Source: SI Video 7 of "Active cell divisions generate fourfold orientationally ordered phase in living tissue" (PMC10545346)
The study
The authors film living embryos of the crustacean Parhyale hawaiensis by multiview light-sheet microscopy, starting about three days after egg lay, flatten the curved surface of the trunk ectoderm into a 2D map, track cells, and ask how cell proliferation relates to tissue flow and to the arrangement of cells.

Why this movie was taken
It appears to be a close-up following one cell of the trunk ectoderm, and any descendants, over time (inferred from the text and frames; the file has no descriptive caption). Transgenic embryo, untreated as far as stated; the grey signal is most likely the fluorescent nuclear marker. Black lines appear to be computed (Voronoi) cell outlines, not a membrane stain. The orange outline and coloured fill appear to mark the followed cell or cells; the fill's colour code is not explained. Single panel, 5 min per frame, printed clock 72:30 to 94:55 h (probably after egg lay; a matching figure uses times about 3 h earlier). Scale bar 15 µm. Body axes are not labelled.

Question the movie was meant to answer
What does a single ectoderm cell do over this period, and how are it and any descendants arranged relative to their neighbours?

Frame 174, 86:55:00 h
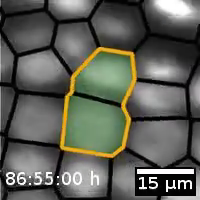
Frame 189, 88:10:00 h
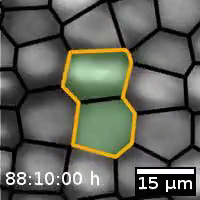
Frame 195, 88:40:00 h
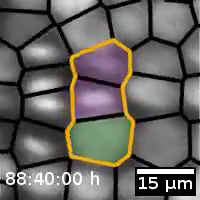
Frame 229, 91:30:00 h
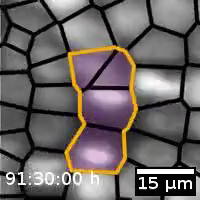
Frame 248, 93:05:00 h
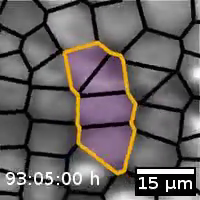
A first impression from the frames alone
Second-round sister timing differs in size and direction between adjacent columns. Seen: in the clone the upper sister splits at 88:25 and the lower at 91:25. On one flank both sisters carry plates at 88:30 and all four daughters are compact at 88:40. On the other flank the lower splits by 90:35 and the upper by about 91:45. Adjacent columns thus give head-first by 3 h, nearly synchronous, and tail-first by just over 1 h. The lower sister stays in interphase although the cell beside it divides, and its territory is no smaller than its sister's around 86:35-87:50, which argues against a simple size threshold. Known: tail-side cells usually divide slightly first in this species (PMC5929908). Inference: a wave may set a window while a cell-intrinsic or local mechanical delay sets the exact time.

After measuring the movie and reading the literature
Crustacean sister cells divide in variable order
Along one body-segment row of one crustacean embryo, the two daughters of a cell divided again anywhere from together to about three hours apart, the tail-side daughter first in 12 of 22 columns, the head-side first in 7 and together in 3.

In the trunk ectoderm of Parhyale, each cell of a parasegment row divides lengthwise into a head-side (ab) and a tail-side (cd) daughter, and both divide again in a second wave spreading from the midline. The first reader saw three adjacent columns complete this round in different orders. All three are confirmed. In the clone, ab divides at about 88:25 and cd at 91:25; in the midline-side neighbour both sisters divide together by 88:40; in the outer neighbour cd divides by 90:35 and ab by 91:45. The flanking pairs are real sisters, because their births are visible.

SI Video 6 shows the same row in full. Following every column reproduced the three lags: 0, +2.92 and -1.17 h (cd minus ab). Of 22 columns with both divisions seen, cd went first in 12, ab in 7, and 3 were tied; median lag -0.67 h, SD 1.36 h. A strict tail-first rule therefore fails in this row, but a tail-first tendency remains likely: 6 of the 8 other columns in the clone's half follow it. The clone is the most head-first column, 2.9 SD from the rest, so the displayed example is real but extreme. Brightening accompanies the painted divisions (34 of 46 events above 1.25-fold, 0 of 42 interphase windows); 12 events were weaker.

What causes the scatter is untested: there is no reporter, perturbation or volume. Residuals around a linear wave are 1.2-1.5 h. A simple size threshold fails in the clone, whose larger sister waited 3 h, and area ratio does not correlate with lag (rho 0.08). Against this, the larger sister went first in 13 of 19 untied columns, so a weak size effect is not excluded. Sisters share part of their deviation (0.90 h against 1.38 h shuffled, p = 0.003), which speaks against purely independent scatter; a curved wave front could produce it too. The reader's 'window plus local timing' is thus plausible, while its 'intrinsic or mechanical' part is inference.

The source paper largely contains the explanation. It plots ab and cd events with broad overlapping scatter in two embryos, reports cycles of 10.7 +/- 2.2 h, finds no strong averaged predictor of timing and says timing need not be precise. Its Fig. 3b shows this clone half divided. I saw the S21 and S23 captions only. Wolff et al. report cd slightly ahead and order varying between limbs. What remains is the sister-paired lag and its reversal along one row: a modest measurement of known variability, in one parasegment of one embryo.

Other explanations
1. Tracking or paint error: about 2%. Anaphase figures and two movies agree for 3 of 3 columns.
2. Tail-first rule with noise, the clone a rare outlier: about 20%. For: 12 of 19 untied columns are cd-first (13 of 20 with column 3); 6 of 8 in the clone's half; published cd-first tendency. Against: 7 of 22 head-first, four of them by 0.75-1.58 h besides the clone.
3. Separate ab and cd wave fronts of different shape, giving spatially patterned lags: about 25% as a contributor. Runs of like sign fit; the clone (+2.92) between 0 and -1.17 does not, since its cd (228) is later than the three lateral cd cells (218, 222, 223).
4. Size threshold: a simple one is contradicted in the clone (larger cd sister, 292 v 221.5 px, goes 3 h later), and area ratio does not correlate with lag (rho 0.08, p = 0.72). But, counted from a check, the larger sister went first in 13 of 19 untied columns, mainly because cd is larger in 18 of 22 and cd-first is common. That is not significant by sign test, but a weak size effect is not excluded. Areas are nucleus-based Voronoi polygons in a projected map, and the clone's are clipped by the orange outline.
5. Local mechanical delay: untested here; the paper's averages argue against a strong effect but do not compare sisters.

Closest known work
Nearest: PMC5929908 (Wolff et al. 2018, Parhyale limb; opened at passages): cd cells 'slightly more advanced' than their ab sisters, and division order varies between two limbs (for example E4cd8/9 before E4cd7 in one limb only). Same: wave, tail-first tendency, variable sequence. Differs: no reversal of ab/cd order stated in the passages read; its birth-time source table was not seen and might contain it.
PMC10545346 (source; opened): same embryo; ab and cd event scatter and cycle-length spread, no sister pairing.
PMC1702535 (Orchestia mandibular segment; opened at passages): stereotyped waves with cell-specific order; no trunk sister lags.
PMC4501849 (C. elegans; opened at passages): sister division asynchrony is a recognised, genetically controlled trait.
PMC7018508 (lineage trees; search abstract only): related cells have correlated cycle durations.
Left as new: sister-paired lags for 22 columns of one parasegment, with reversal of sign along the row. Scholtz 1990 was not available.

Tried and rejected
Tracking error in the clone (two movies and brightening agree). Mis-paired flank sisters (births seen). Strict tail-first rule (7 of 22 head-first). Simple size threshold (contradicted in the clone, no correlation; weak effect not excluded, larger first in 13 of 19). Columns 3 and 23 left out of the statistics for the reasons given. First brightness script failed on short tracks; repeated with those controls omitted. Fig. 3c has too coarse a colour scale to read lags.

